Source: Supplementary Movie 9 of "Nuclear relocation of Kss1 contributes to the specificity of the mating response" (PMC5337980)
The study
The author films living budding yeast (W303 background) carrying a fluorescently tagged MAP kinase, Kss1, and uses mutants, mating pheromone and kinase inhibition to study what controls where Kss1 is found in the cell. Kss1 and a second MAP kinase, Fus3, both act in the mating pathway.

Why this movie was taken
Both kinases are present as analog-sensitive versions (Kss1-as-YFP and Fus3-as), so the drug NAPP1 blocks the activity of both. Mating pheromone (α-factor, 1 µM) is added at time 0 and NAPP1 about 10 min later. The three panels appear to be, left to right: brightfield; CFP-tagged histone (Hta2), marking nuclei (cyan); Kss1-as-YFP (yellow, display range 100-400). Widefield epifluorescence, 40X oil objective, 30 °C. The printed clock runs from -3 to +26 min over 30 frames, so about 1 min per frame. No scale bar is visible in the frames shown.

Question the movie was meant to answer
Does the distribution of Kss1 between nucleus and cytoplasm change during the movie, and if so, when and how, relative to the two additions?

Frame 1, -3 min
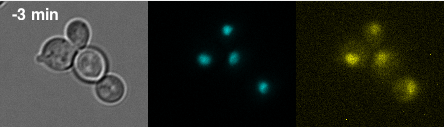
These yeast cells, MATa if they are to answer α-factor, carry a relay from the cell surface to mating genes. Known from other work: α-factor binds the receptor Ste2, the freed Gβγ recruits the scaffold Ste5, and the kinases Ste11 and Ste7 then phosphorylate Fus3 and Kss1. In the nucleus, unstimulated Kss1 binds the transcription factor Ste12 and its Dig1/Dig2 repressors; once active, the MAP kinases relieve that repression. NAPP1 fits the enlarged ATP pocket of the analog-sensitive kinases and blocks their catalysis, but should not directly stop Ste7 from phosphorylating them. Adding it after pheromone therefore asks whether Kss1's location depends on MAP kinase activity or on upstream signalling.

Before pheromone, Kss1 is already concentrated in the nucleus: in all four cells the strongest Kss1-as-YFP signal coincides with the compact Hta2-marked nucleus, over a weaker cytoplasmic haze. Binding to nuclear partners such as Ste12 probably retains it there. The enrichment is sharpest in the cell with a small bud, while the cell at the opposite end of the cluster has more cytoplasmic signal; out-of-focus widefield light limits finer comparison. That small bud shows the cell has passed Start and is cycling, its single nucleus still in the mother.

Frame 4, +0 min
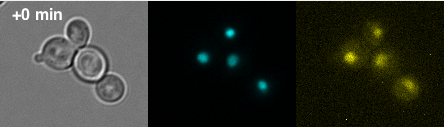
Kss1 holds a steady nuclear-enriched distribution up to the moment of pheromone addition. Over three minutes the Kss1-as-YFP peak stays on the Hta2-marked nucleus in all four cells, at roughly three to four times the cytoplasmic level in the unbudded cells and nearly six times in the budded one. The far-end cell keeps the highest cytoplasmic level, but its nuclear-to-cytoplasmic ratio is close to that of the small unbudded cell, so it may simply hold more Kss1 overall. The steadiness probably reflects balanced exchange, with Kss1 moving through nuclear pores while nuclear partners hold part of the pool. The +0 min frame is effectively the last baseline and shows no pheromone response yet.

Meanwhile the budded cell keeps growing: its bud rounds up beyond a narrower neck, as polarized secretion delivers membrane and wall material there. Known from other work, Cln2-CDK phosphorylates Ste5 and prevents its recruitment to the membrane, making S-phase cells refractory (PMC4521377), so this cell may respond to α-factor less or later than its unbudded neighbours.

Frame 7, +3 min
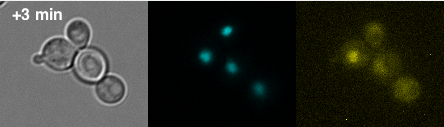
Within two to three minutes of pheromone addition, Kss1 leaves the nucleus in all three unbudded cells, well before NAPP1. The small unbudded cell next to the budded one gives the clearest evidence: its Kss1-as-YFP peak persists at +1 min but spreads nearly evenly through the cell by +2, and only a slight peak shows at +3 although its Hta2-marked nucleus is compact again. The far-end cell evens out too, starting by +1, but its nucleus blurs out of focus, which exaggerates the loss. The central cell loses part of its nuclear Kss1: at +2 its nucleus is as sharp as before pheromone, yet its peak is clearly weaker, and by +3 weaker still.

This speed suggests relocation of existing Kss1, not new synthesis. Probably Ste7 phosphorylation, MAP kinase activity, or both loosen Kss1 from Ste12-Dig partners, letting it equilibrate through nuclear pores; these frames cannot separate the two.

The budded cell still has strong nuclear Kss1, with a first weakening only at +3 min. A later start is what one would expect if post-Start CDK activity dampens its pheromone signalling, though that remains an inference from one cell.

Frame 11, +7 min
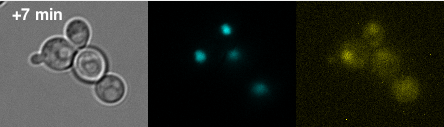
Kss1 stays redistributed in the unbudded cells and now also leaves the nucleus of the budded cell, more slowly and only in part. The budded cell's ratio of nuclear to cytoplasmic Kss1-as-YFP drops to about two thirds of its pre-pheromone value by +6 and +7 min, while its Hta2 signal stays as sharp and strong as before, so focus cannot explain the loss. The cell therefore does answer pheromone, several minutes behind its neighbours. Its bud enlarges and its nucleus shifts toward the neck, so the cell cycle is probably continuing; in budding yeast, cytoplasmic microtubules draw the nucleus there before division.

The far-end cell keeps its Kss1 nearly even throughout. The central cell has also truly lost nuclear Kss1: at +4 and +5, with its nucleus well focused, its peak is roughly two thirds of the earlier strength relative to cytoplasm. Only at +6 and +7 does blur make it hard to judge. The small unbudded cell stays even at +4 and +5 min, then shows a modest peak over its nucleus at +6 and +7. Some Kss1 may be rebinding nuclear partners there, but its Hta2 signal sharpens at the same time, so better focus could contribute.

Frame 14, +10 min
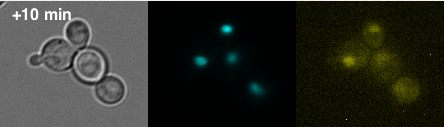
Kss1 holds a new, cell-specific balance up to about the time of NAPP1 addition, so +10 min serves as the pheromone-treated baseline. The far-end cell gives firmer evidence of real redistribution: its Kss1-as-YFP stays nearly even at +8 and +10 min although its Hta2-marked nucleus is somewhat better focused, so blur alone cannot explain the missing nuclear peak. Continued signalling probably keeps Kss1 from being retained there.

The small unbudded cell keeps a modest nuclear peak at every time point, well below its pre-pheromone level. Its nucleus was also compact at +5 min, when Kss1 was even, so partial return is now more likely than a focus effect, perhaps through feedback or renewed partner binding. The central cell shows only a weak, broad peak over a blurred nucleus.

The budded cell's slow release levels off: its peak is still the strongest in the cluster, but relative to cytoplasm it sits near 60 to 65 percent of its pre-pheromone value while its nucleus remains well focused. Partial release fits a weaker pheromone signal after Start, though this is one cell. Its nucleus wanders but stays in the mother, undivided.

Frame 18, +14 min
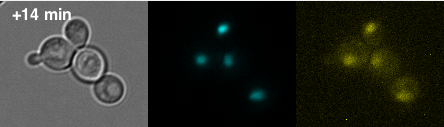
Within about a minute of NAPP1 addition, Kss1 re-enters the nucleus, so keeping it out appears to require ongoing MAP kinase activity. The small unbudded cell is the cleanest case: its Hta2-marked nucleus is equally sharp at +10 and +11 min, yet its ratio of nuclear to cytoplasmic Kss1-as-YFP jumps from about 2.4 to 3.8 and then stays high. The far-end cell makes the most dramatic switch, from nearly even at +10 to a peak that strengthens by +12 and follows the nucleus. Its nucleus also comes into focus at +11, but at +14 it is about as blurred as at +10 and the peak persists. The central cell regains a clearer peak, and the budded cell's partly depleted nuclear pool strengthens too, reaching about 80 percent of its pre-pheromone ratio at +12 before its nucleus blurs.

NAPP1 should leave Ste7 able to phosphorylate Kss1, so that phosphorylation alone probably does not keep Kss1 out while both inhibited kinases are present. Phosphatases may reverse MAP kinase phosphorylation of Ste12 or Dig partners, restoring docking sites that retain Kss1. Known from other work, a nuclear sensor of Fus3 activity likewise returns to its basal nuclear level within 7 minutes of NAPP1 (PMC4521377). Drug-induced changes in Kss1's shape, or adaptation, remain possible, and this movie cannot say whose activity matters.

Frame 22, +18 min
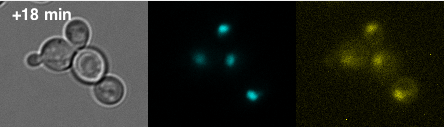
Kss1 stays in the nucleus for the next four minutes, so its return after NAPP1 was a fast step to a new steady state rather than a passing fluctuation. In the far-end cell, the Kss1-as-YFP peak persists over the Hta2-marked nucleus at every time point and follows it across the cell, with a weaker cytoplasmic pool remaining. The small unbudded cell now holds Kss1 more tightly than before pheromone, at four to five times its cytoplasmic level compared with about three, although its nucleus is no sharper than it was then. The central cell climbs back to about its pre-pheromone ratio by +17 and +18. Better focus accounts for some of the sharpening in the far-end and central cells, so I would not claim further import there.

If α-factor is still present, as the design implies, upstream signalling without MAP kinase catalysis is probably not enough to drive these cells' Kss1 out again. Restored binding to Ste12-Dig partners would explain the sustained retention, but those partners are not imaged.

The budded cell's Kss1 peak weakens at +18, but its Hta2 signal blurs and dims too, so focus probably explains this. Its nucleus remains undivided. The unbudded cells keep their outlines, the small one tapered as it was from the start; mating projections would be hard to judge this early anyway.

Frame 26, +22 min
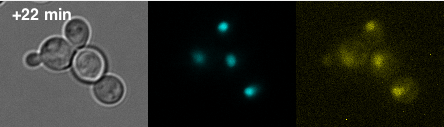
Kss1 remains nuclear in the three unbudded cells about 12 minutes after NAPP1, so I see no sign that the pathway escapes the drug and drives Kss1 out again. The far-end cell is the strongest case: its Hta2-marked nucleus shifts and briefly elongates at +21 min, and the Kss1-as-YFP peak takes on a similar outline. Kss1 is therefore following the nucleus itself, while a weaker cytoplasmic pool persists, probably exchanging with it through nuclear pores. The small unbudded and central cells also keep clear peaks.

The budded cell is less certain. Its Kss1 peak recovers at +19, broadens across the mother cell at +20 and +21, and is partly visible again at +22. Its Hta2 signal stays dim and blurred, so focus probably contributes, although the blur at +18 was similar and some real redistribution remains possible. Its nucleus is still undivided, and faint Kss1 signal in the bud fits a shared mother–bud cytoplasm.

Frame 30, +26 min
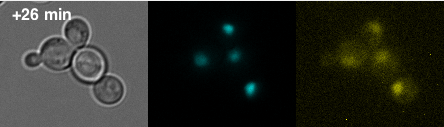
Kss1 stays nuclear in the far-end cell to the end of the movie, about 16 minutes after NAPP1: its Kss1-as-YFP peak remains on the Hta2-marked nucleus, with a weaker cytoplasmic pool. The budded cell's nuclear peak becomes clearer again as its Hta2 signal sharpens at +24 and +25 min, so focus explains much of the spread at +20 and +21. At similar sharpness it is still a little weaker than at +19, so slight release is possible. Its nucleus is still undivided. The central cell's peak weakens at +25 and +26 as its nucleus blurs, so real loss cannot be judged. The small unbudded cell's peak starts to fade at +23, while its nucleus is still sharp, and its cytoplasmic signal rises slightly. Bleaching would dim both together, so a modest release is likely, back to about its pre-pheromone ratio; blur adds to the fading from +24.

Overall, Kss1 left the nucleus within minutes of pheromone, quickly in the unbudded cells and slowly and partly in the budded one, and moved back within one to two minutes of NAPP1. That favours MAP kinase activity as what keeps Kss1 out, probably by loosening nuclear anchors such as Ste12-Dig. Adaptation is unlikely to explain the return: in a companion movie of wild-type Kss1-YFP with no inhibitor listed, Kss1 left equally fast and stayed largely out through +14 min.

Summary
Kss1 exchanges between nucleus and cytoplasm, and its distribution probably depends on how tightly nuclear partners hold it. Known from other work, these include Ste12 and Dig1/Dig2, and pheromone activates Kss1 and Fus3 through Ste5, Ste11 and Ste7. In a companion ste12Δ movie, Kss1 is less concentrated in the nucleus before pheromone than in wild type, as an anchoring role for Ste12 predicts. From -3 to 0 min, Kss1-as-YFP was concentrated over the Hta2-marked nucleus in all four cells. By +2 to +3 min after α-factor, Kss1 had spread nearly evenly through the far-end and small unbudded cells, and the central cell had lost part of its nuclear pool. The budded cell lagged: its nuclear-to-cytoplasmic ratio fell gradually to about 60 to 65 percent by +6 to +8. The far-end cell stayed even to +10, while the small unbudded cell partly recovered from about +6. After NAPP1, nuclear Kss1 rose in all four cells by +11 to +12 and persisted to +26 in the far-end cell. The small cell eased back to about its starting ratio from +23; late weakening elsewhere is confounded by focus. The bud grew throughout, over an undivided nucleus.

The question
Yes, Kss1's distribution changes, in two steps. It leaves the nucleus within about one to three minutes of α-factor in the unbudded cells, and over about six minutes and only partly in the budded one, before NAPP1 (compare 0 with +3 and +7 min). It becomes nuclear again within about one to two minutes of the nominal NAPP1 addition (compare +10 with +11 and +12). The far-end cell shows the largest switch; the small unbudded cell gives the cleanest return, because its nucleus was equally sharp before and after. The movie answers when and how clearly, though for only four cells. Why is answered only partly. Wild-type Kss1-YFP in a companion movie with no inhibitor listed stayed largely out to +14 min, so adaptation is an unlikely cause of the return, and MAP kinase activity probably keeps Kss1 out. Yet Kss1 and Fus3 are both inhibited here. In a companion fus3Δ movie labelled with NAPP1, Kss1-as still lost about a third of its nuclear ratio, so Kss1's own catalysis may not be essential when Fus3 is absent; the drug's timing there is not stated.

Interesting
First, the budded cell released Kss1 later and less completely than its neighbours while its bud grew. CDK acting on Ste5 after Start may dampen signalling: with a nuclear sensor of Fus3/Kss1 activity, G1 cells respond in 3 to 4 minutes, S-phase cells are refractory and some G2/M cells are slow (PMC4521377). Confidence is moderate that the lag is real and low on its cause, from one cell. Imaging Kss1 with a Whi5 marker in many cells, with CDK-resistant Ste5, would test this.

Second, the small unbudded cell regained a modest nuclear peak at +6 to +7 min, before NAPP1. Negative feedback, or newly made Ste12, could restore retention. Confidence is moderate that the return is real and low on its cause. A pheromone-only time course, with and without Msg5 phosphatase or the regulator Sst2, would help.

Third, after NAPP1 the far-end and small unbudded cells held more nuclear Kss1, relative to cytoplasm, than before pheromone, roughly four times the cytoplasm against three, even at times when their nuclei were similarly sharp. Basal MAP kinase activity may normally limit retention, or pheromone may have increased nuclear partners. Confidence is low to moderate, since nuclei moved within the cells and the rise was not seen in the other two. Z-stacks of nuclear-to-cytoplasmic ratio with NAPP1 alone, and after pheromone with translation blocked, would separate these.

